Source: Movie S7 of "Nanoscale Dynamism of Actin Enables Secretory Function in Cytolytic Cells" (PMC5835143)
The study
The authors use live super-resolution microscopy to film filamentous actin at the immune synapse, the face a natural killer (NK) cell presses against its target, and test how actin regulators and lytic granule release are related. Here antibody-coated glass replaces the target cell.

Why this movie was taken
It is a drug addition and washout test on living cells. NK92 cells, a human NK line, express LifeAct-mEmerald, an F-actin reporter (greyscale, brighter where there is more reporter signal). They had spread for 30 min on glass coated with anti-CD18 and anti-NKp30. One panel, TIRF-SIM, showing the cell face on the glass. A control period is followed by 50 µM CK666, an inhibitor of the Arp2/3 complex, which nucleates branched actin, and then by washout with medium. On-screen labels name the phase. The printed clock runs from -125 to 595 s; stated frame interval 5 s, with acquisition described as discontinuous for treatment and washout. Scale bar 5 µm.

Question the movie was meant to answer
Does the F-actin at the synapse depend on Arp2/3 activity, and is any effect of the inhibitor reversible?

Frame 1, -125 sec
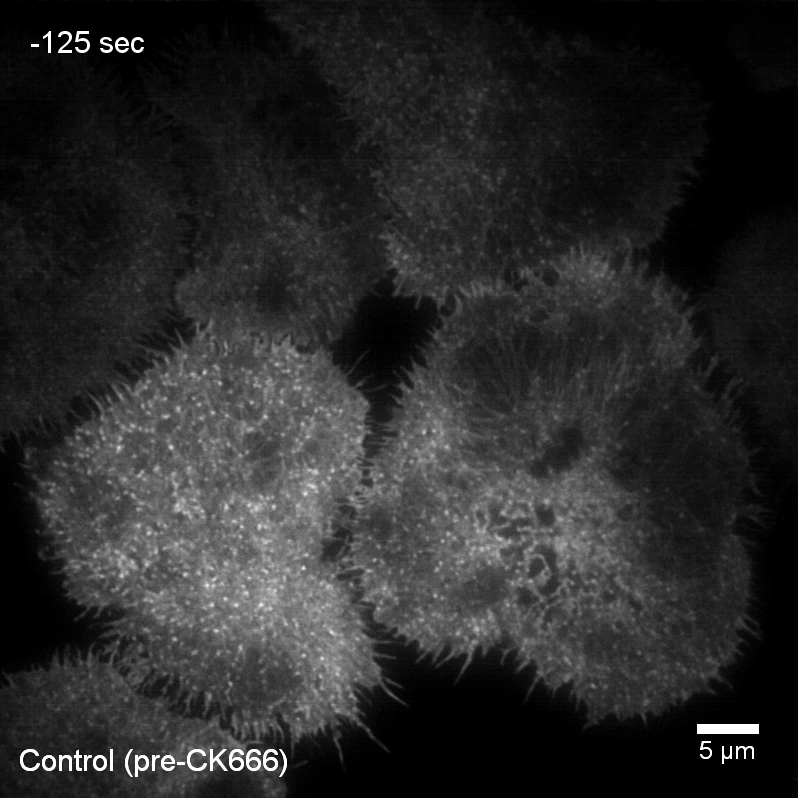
These NK92 cells have treated the antibody-coated glass as a target: anti-CD18 engages the integrin LFA-1 and anti-NKp30 an activating receptor, and together they drive spreading and synapse formation. At such a synapse, a thin actin cortex supports the membrane and adhesion, yet must leave gaps through which lytic granules can reach the membrane and be released. Arp2/3 builds branched filaments from the sides of existing ones, while formins and similar factors extend unbranched filaments; constant disassembly recycles the subunits. CK666 holds Arp2/3 inactive, so it blocks new branches, and structures that need continual branching should fade as their old filaments turn over.

Before the drug, the cells are fully spread and carry several kinds of F-actin. LifeAct marks a fine mesh across the contact face, studded with many submicron foci, densest in the brightest cell; these are probably sites of local branched nucleation, which the inhibitor will test. Thin spikes, probably bundled filopodia or retraction fibres, fringe the edges and bridge to neighbours. The large neighbouring cell also has long fine fibres and actin-poor openings several micrometres or less across, some rimmed by actin, near its centre. Brightness differences between cells may partly reflect reporter expression.

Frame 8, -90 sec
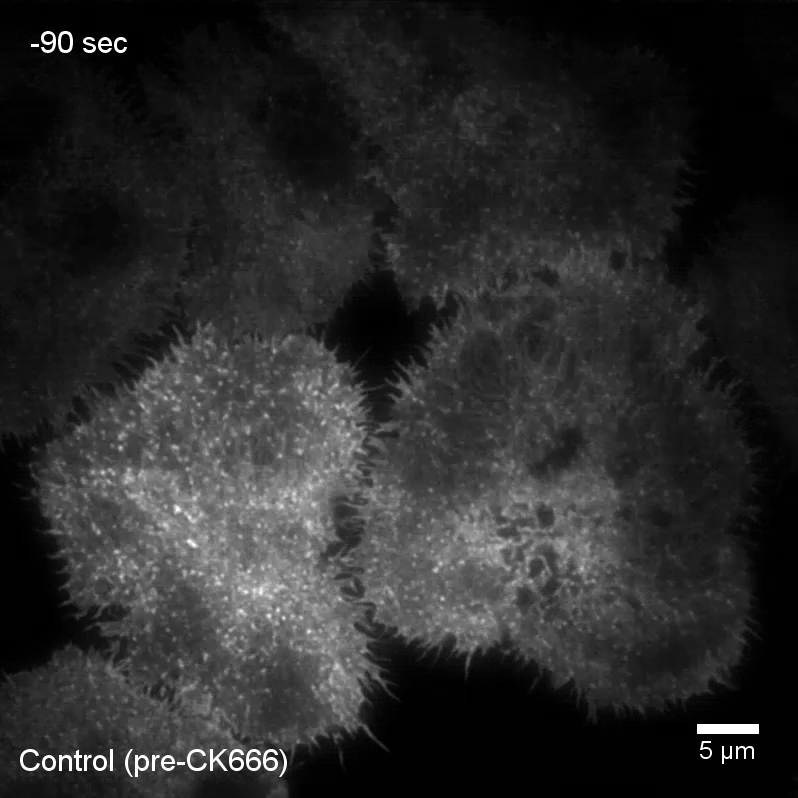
The unperturbed synapse is already remodelling, giving the baseline turnover against which the drug must be judged. Individual foci appear, fade or shift between 5 s frames, so the punctate F-actin is probably being assembled and dismantled continually. On a larger scale, the actin-rich zones move: in the brightest cell a dense diagonal band emerges as the area below it thins, while in the large neighbour the left flank loses close to half its signal and the formerly sparse upper sector fills with mesh. Its long fibres also become hard to see, but the recording loses fine detail from about -95 s, so their loss is less certain than the zone shifts. Such shifting zones resemble the actin waves of mast cells, where formins arrive before Arp2/3 (PMC11378572), though small changes in how closely the membrane apposes the glass could also alter the TIRF signal.

The neighbour's central openings keep their positions and change only modestly in outline, so these gaps outlast the foci around them. The cell footprints and fringing spikes largely hold, suggesting that adhesion is stable while the cortex recycles.

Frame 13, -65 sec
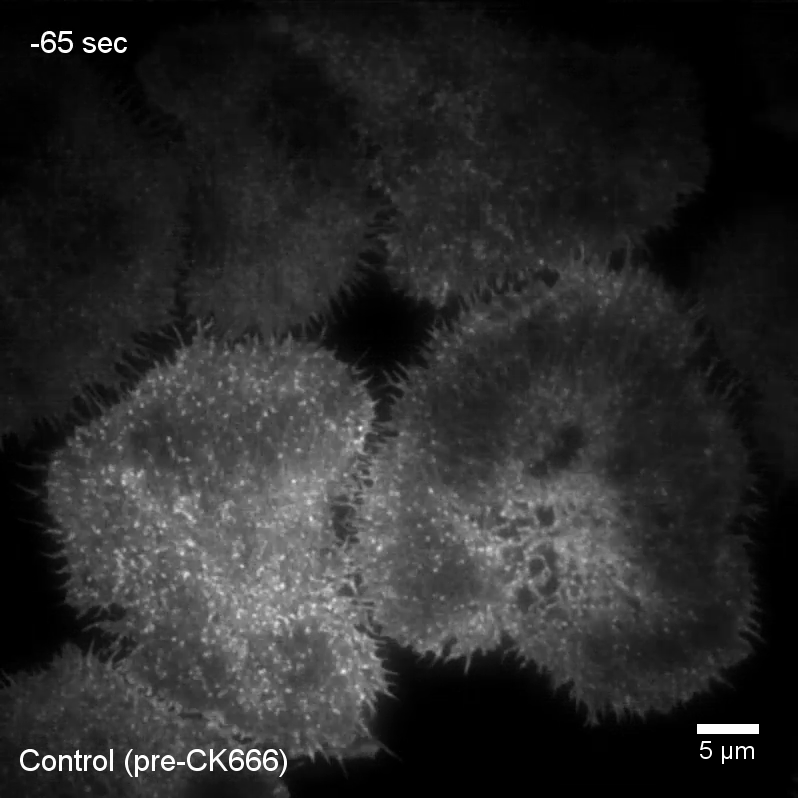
The actin-rich zones keep travelling, and edge movement now accompanies them. In the brightest cell, F-actin thins across the upper face while mesh and foci fill the previously sparse lower lobe. There the margin advances around its spikes, whereas the opposite flank draws back about a micrometre and leaves thin spikes that are probably retraction fibres. The large neighbour's upper interior dims as a denser band forms along its outer margin, and its left lobe thins centrally but keeps scattered foci. The cell above it pushes out a smoother edge, consistent with lamellipodial growth. All this fits propagating branched assembly followed by disassembly, with membrane pushed outward where polymerisation reaches the edge, but Arp2/3 dependence is still untested.

The footprints are therefore less fixed than the last note suggested. The neighbour's central openings persist with their actin rims, perhaps because local structure or organelles beneath keep the cortex excluded there.

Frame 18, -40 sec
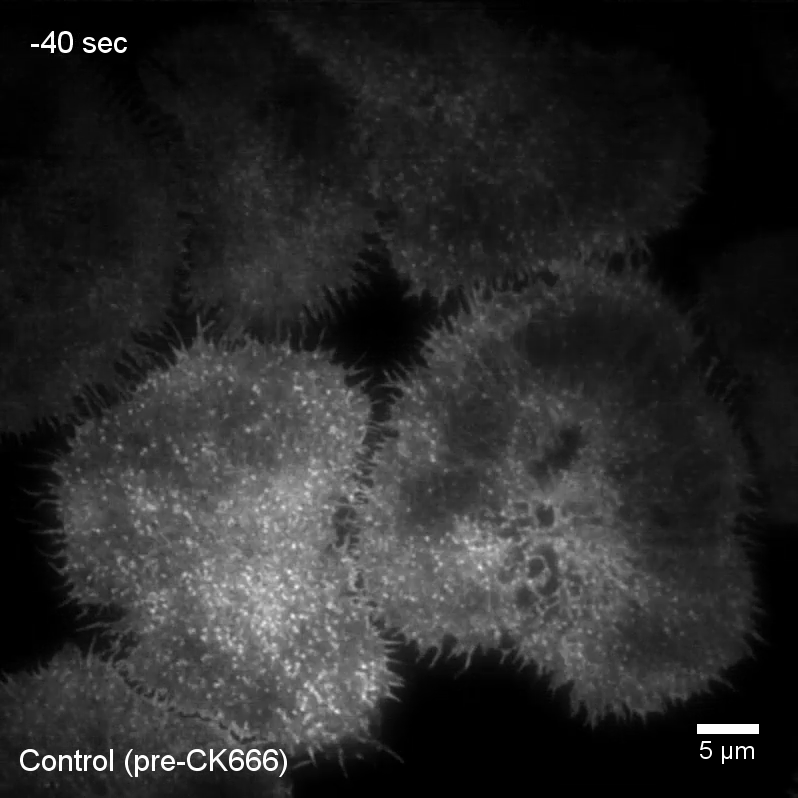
The cortex keeps cycling between F-actin-rich and F-actin-poor states, and individual regions now reverse state within about 25 s. In the large neighbour, the thinned centre of the left lobe refills with mesh and foci, while the cortex just above it dims into a new sparse patch. F-actin also spreads inward from the upper-left margin and fills part of the lower lobe. In the brightest cell, a dense cluster of foci consolidates toward the lower half and foci brighten along the lower lobe's margin; its left flank draws back nearly another micrometre, leaving spikes behind.

This fits a travelling cycle in which local nucleation builds a dense network that severing and depolymerisation then clear. Such rapid clearance suggests that, if Arp2/3 supplies the new filaments, blocking it could deplete the foci and mesh within tens of seconds.

The neighbour's central openings again stay put as surrounding F-actin changes, so they are probably held by something slower than this cycle.

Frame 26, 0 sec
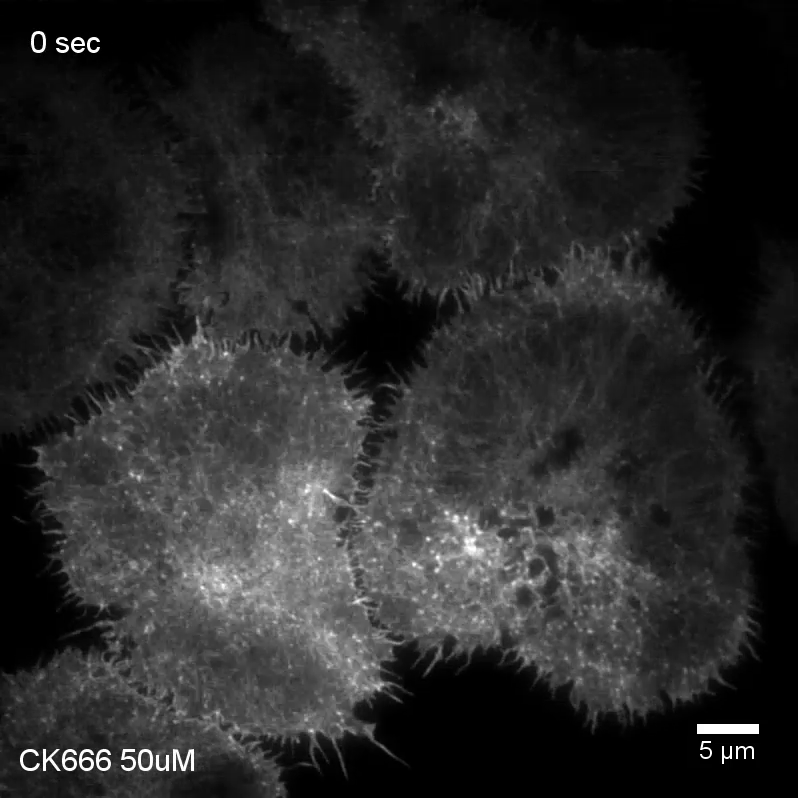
The synapse has lost most of its F-actin foci now that CK666 is present, the first evidence here that they need Arp2/3. Up to -5 s the cortex kept cycling and the brightest cell stayed densely studded. At 0 s the density of distinct foci has fallen by half or more there, in the cell above and in the neighbour's upper half, leaving scattered foci and a few diffuse patches over fine fibres. In T cells CK666 also removes synaptic foci, whereas an inactive isomer does not (PMC4355629), and in B cells fibres replace them (PMC6917489). Acquisition was discontinuous, so the true exposure time, and hence the speed of loss, is unknown; sharp fibres and spikes argue against simple defocus.

F-actin does not collapse overall. Long thin fibres show in the neighbour's upper half and edge spikes persist, so unbranched filaments, probably formin-built, and adhesion survive. The cell beyond the neighbour's right flank has drawn its contact edge back by several micrometres, but most of that happened before the drug.

The response is uneven: the neighbour's lower half keeps its foci and gains F-actin beside its persistent openings. Incomplete inhibition is a likely reason, because CK666 spares Arp2/3 complexes containing ARPC1B, the form most abundant in immune cells (PMC11316031).

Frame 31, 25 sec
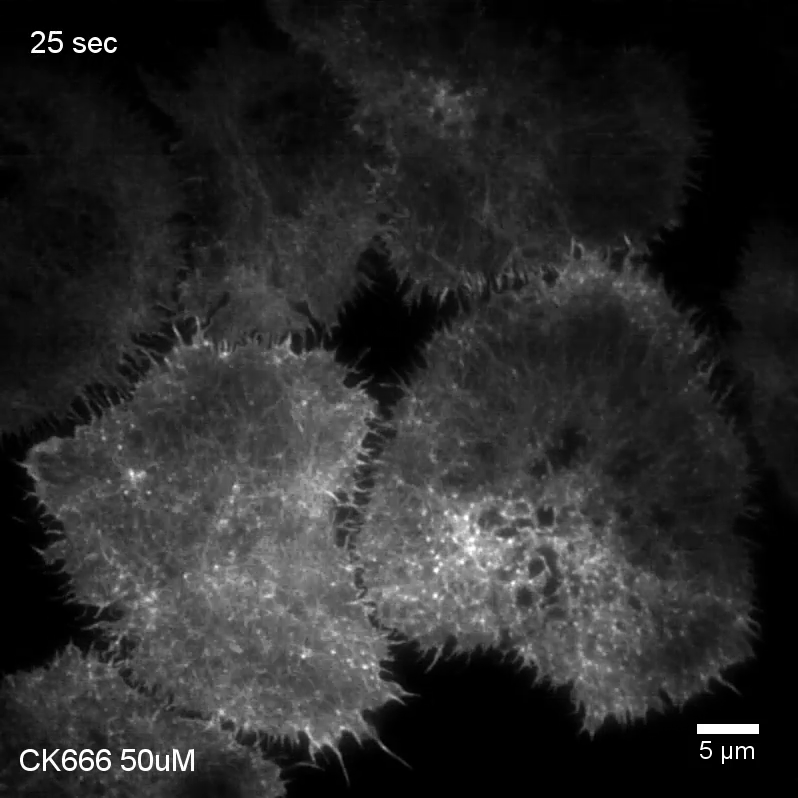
Arp2/3 inhibition has thinned the cortex without stopping it: F-actin still turns over and cells still push out membrane under CK666. In the brightest cell, the dense patch in the lower centre disperses over about 25 s and the one on the flank facing the neighbour flickers and weakens, while the sparse lower lobe refills with fine mesh and scattered foci, leaving a more even, fibrous network. The foci do not return to their control density. This cell's left corner pushes out a smooth, actin-rimmed lobe by about a micrometre, and its lower-right margin also advances by about a micrometre. The cell beyond the neighbour's right flank brings its contact edge forward by roughly 3 µm. Protrusion, or closer contact with the glass, is therefore still possible.

The neighbour stays split. Its upper half remains a foci-poor weave of thin fibres, but its lower half keeps dense foci and brightens as F-actin gathers beside and around the persistent openings. Residual Arp2/3 activity is the likeliest explanation; formin-driven assembly or contraction gathering existing filaments could contribute.

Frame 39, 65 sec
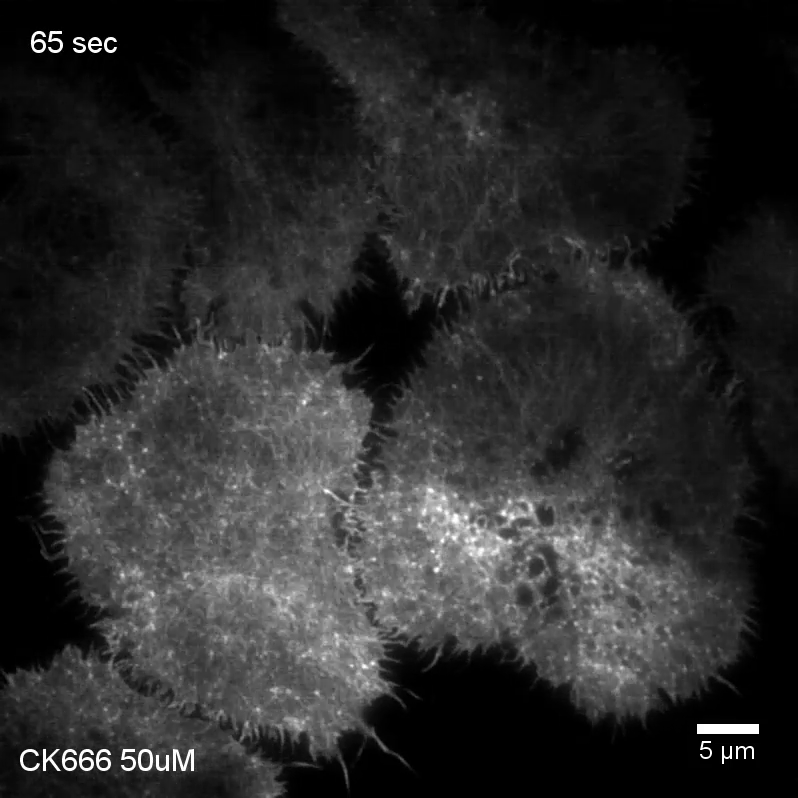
Under CK666 the cells keep redistributing F-actin, and a protrusion in the brightest cell grows but fails to hold. The lobe at its left corner, thin inside and rimmed with F-actin, extends by almost another micrometre to about 40 s, then draws back roughly 2.5 µm by 65 s to a rounder edge with a few thin spikes. The margin may no longer be resupplied with branched filaments, though control flanks also retracted. The cell beyond the neighbour's right flank instead advances by about 2 µm more, so edges differ in the same drug.

Inside the brightest cell, a bright node behind that lobe carries radiating fibres until about 55 s. A dense fibrous band along the flank facing the neighbour strengthens to about 40 s, then disperses, leaving mesh with small, scattered foci. Turnover therefore continues, probably through formins plus residual Arp2/3.

The neighbour's split deepens: its upper half keeps long thin fibres, while foci-rich mesh spreads into the previously sparse right side of its lower half, which brightens by about three-quarters. Such spread supports continued local assembly over slow clearance. Its central openings persist, so they do not depend on full Arp2/3 activity over this period.

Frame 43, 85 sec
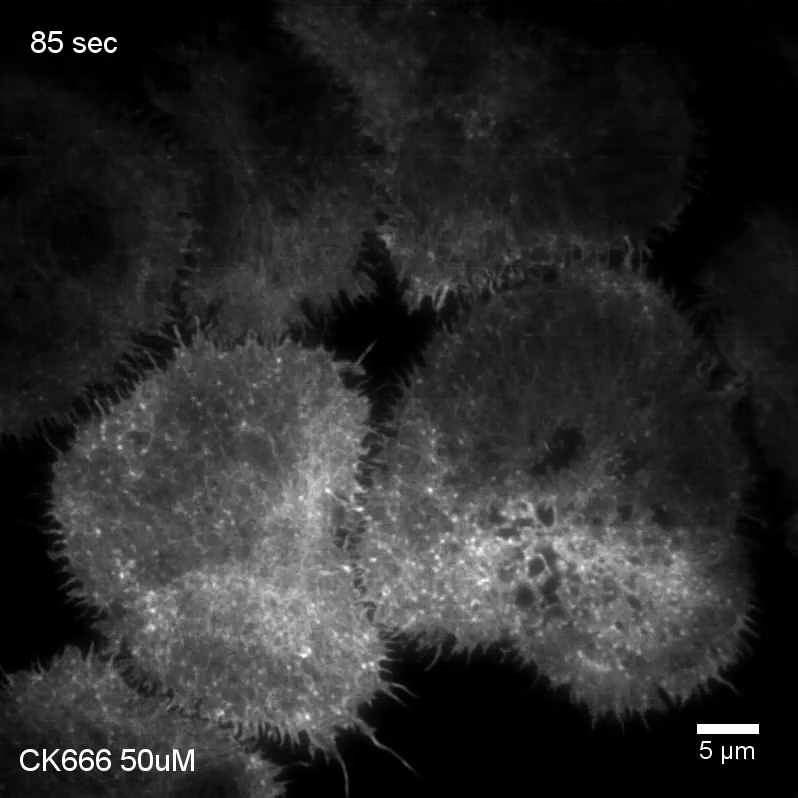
F-actin in the brightest cell is still cycling under CK666, and the dense band that dispersed by 65 s now re-forms along the same flank. It appears by 70–75 s and strengthens until about 85 s, extending toward a second dense band across the lower half, while the cortex in the upper interior and lower lobe thins. The recurrence suggests that the control of where F-actin assembles survives the inhibitor, although one repeat cannot show a rhythm. In mast cells, formin waves persist and even strengthen under CK666 (PMC11378572). Both bands here are mostly fine fibrous mesh with scattered foci, so formin assembly or contraction may carry the cycle without full Arp2/3 activity. Residual Arp2/3 or closer membrane apposition could also contribute.

This cell's left edge draws back by about 0.5 µm, leaving spikes. In the neighbour, the focus cluster left of the openings disperses while mesh below and right of them stays dense; its long upper fibres also fade. The cell above largely loses its focus cluster, consistent with continuing inhibition. The openings again persist.

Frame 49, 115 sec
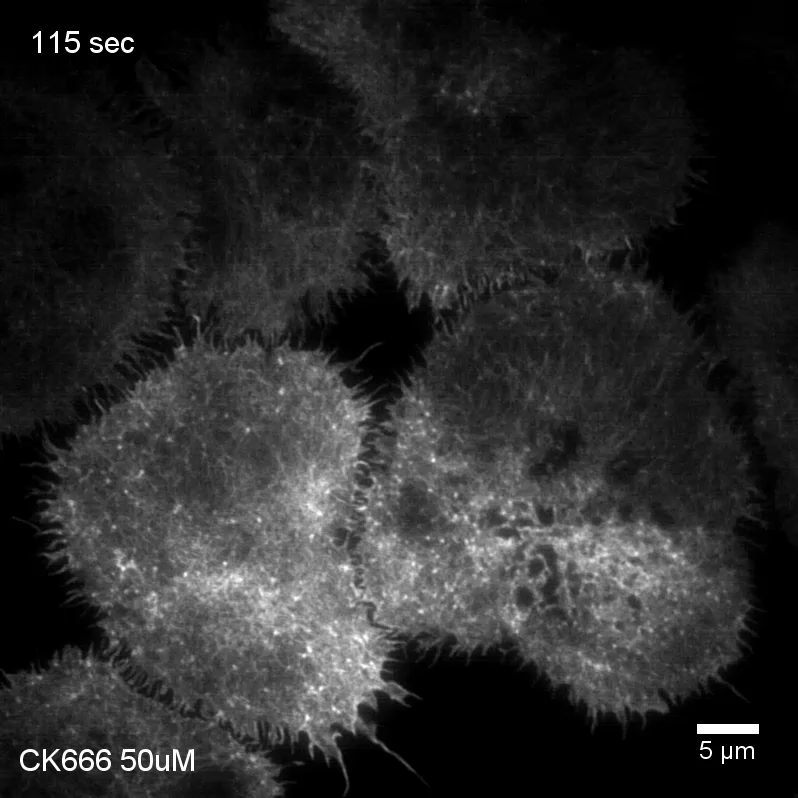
Arp2/3 inhibition leaves a cortex in which gaps can open while the remaining F-actin gathers into strands and patches. In the neighbour's left lobe, a region about 3 µm across begins to thin by 90–95 s and stays sparse from 100 s, within mesh that had been rich in foci. Clearance outpacing new branching could produce this, but control cells also formed sparse patches, and the membrane may have lifted locally from the glass. Around the central openings, foci give way to more continuous strands and rims, and some lower gaps look partly joined. The openings persist but are less fixed in shape than I suggested, probably as contraction or bundling gathers the surrounding filaments.

In the brightest cell, the flank band shrinks to a compact patch while the lower band sharpens and F-actin builds up in the lower-right lobe, so redistribution continues. At its lower-right corner, thin sheets of membrane fill in between the spikes, a small local protrusion that does not need full Arp2/3 activity; spikes also lengthen along its left edge. The neighbour's long upper fibres look clear again, supporting survival of unbranched F-actin, although the recording is also crisper here, so they may simply be easier to see.

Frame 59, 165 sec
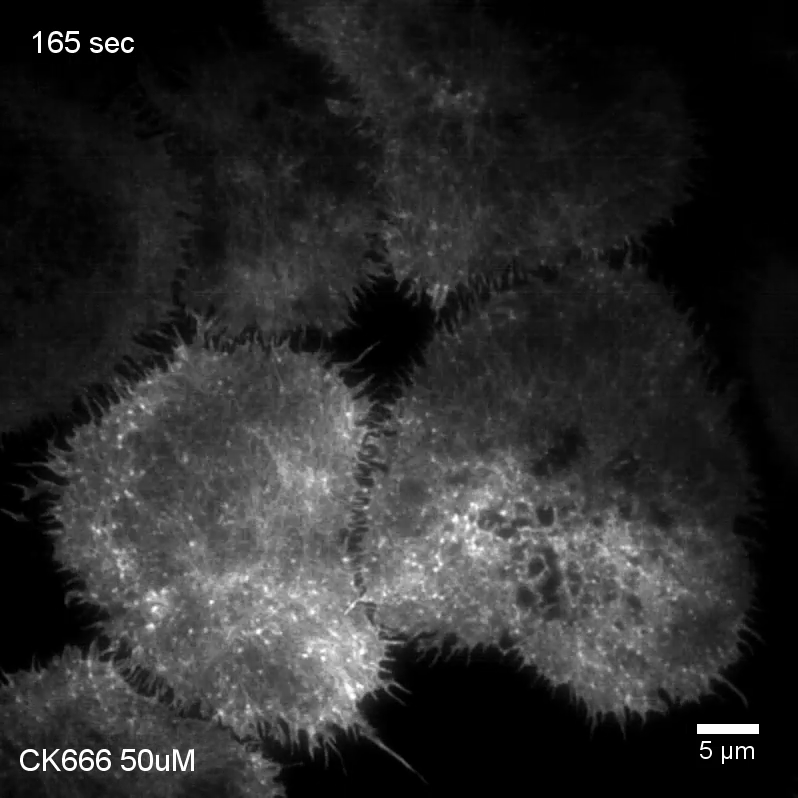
The NK cells keep rebuilding F-actin under CK666, so 50 µM has redistributed the cortex and not arrested it. The gap in the neighbour's left lobe stays open to about 130 s, then mesh refills it by 140–150 s. A second sparse patch opens near its lower-right margin from about 130 s and is filling again by 165 s. These reversals weaken my suggestion that clearance was simply outpacing branching. The lobe's upper part loses foci, while by 165 s a dense cluster has formed left of the central openings. The returning foci fit residual Arp2/3 activity, though contraction could also gather existing filaments.

In the brightest cell, the flank band fades by 140 s and re-forms around 155 s as a patch of fine fibres, then weakens. The lower band broadens, and F-actin goes on accumulating in the lower-right lobe as short fibres and foci, about a third brighter than at 25 s, consistent with continued formin assembly.

The neighbour's upper half stays poor in foci. The openings persist, with several lower gaps forming a connected cluster. The cell beyond its right flank withdraws its contact edge by about 4 µm, as it did before the drug.

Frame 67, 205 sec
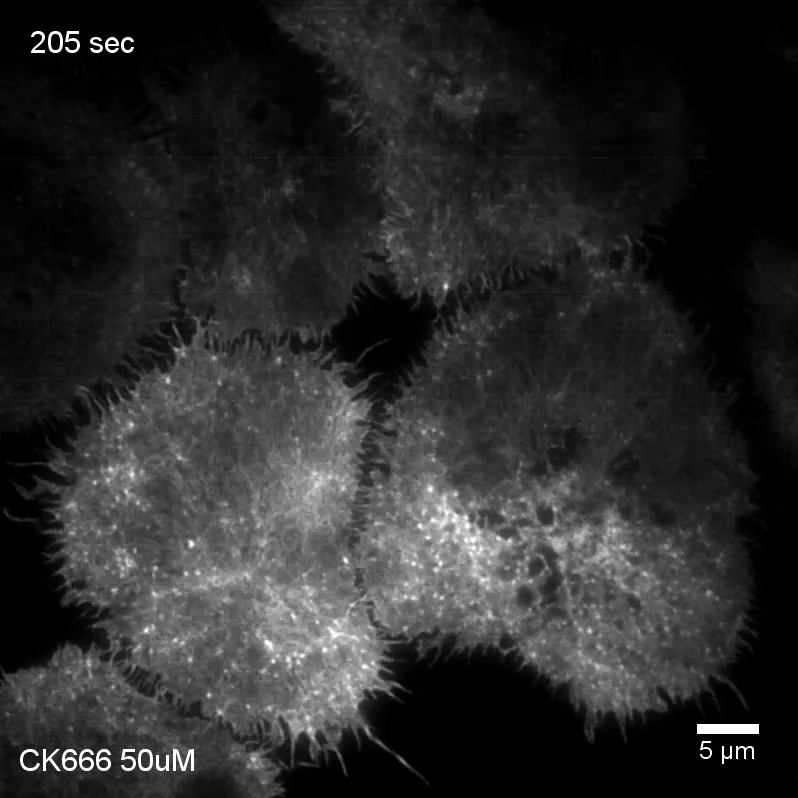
The cortex keeps sorting into F-actin-rich and F-actin-poor territories under CK666, and discrete foci remain prominent in the rich ones. In the neighbour, foci thin out above the left lobe while the cluster beside the central openings becomes denser by 200–205 s, sharpening the border with the depleted upper half. Persistent foci this late make residual Arp2/3 activity more plausible than simple slow decay, though other nucleators or contraction could contribute. The openings largely hold, but F-actin encroaches on those nearest the cluster.

In the brightest cell, the flank patch spreads and weakens around 180–185 s, then condenses into a compact patch of fine mesh by 200 s. The lower-right lobe keeps its F-actin, now about 40% brighter than at 25 s, but the short fibres packed along its margin until about 185 s rearrange into strands and chained foci, and a narrow band sharpens across the cell above them. Filaments are therefore being reorganised faster than the lobe gains or loses them, while stable footprints and persistent spikes suggest that adhesion and bundled filaments outlast this remodelling.

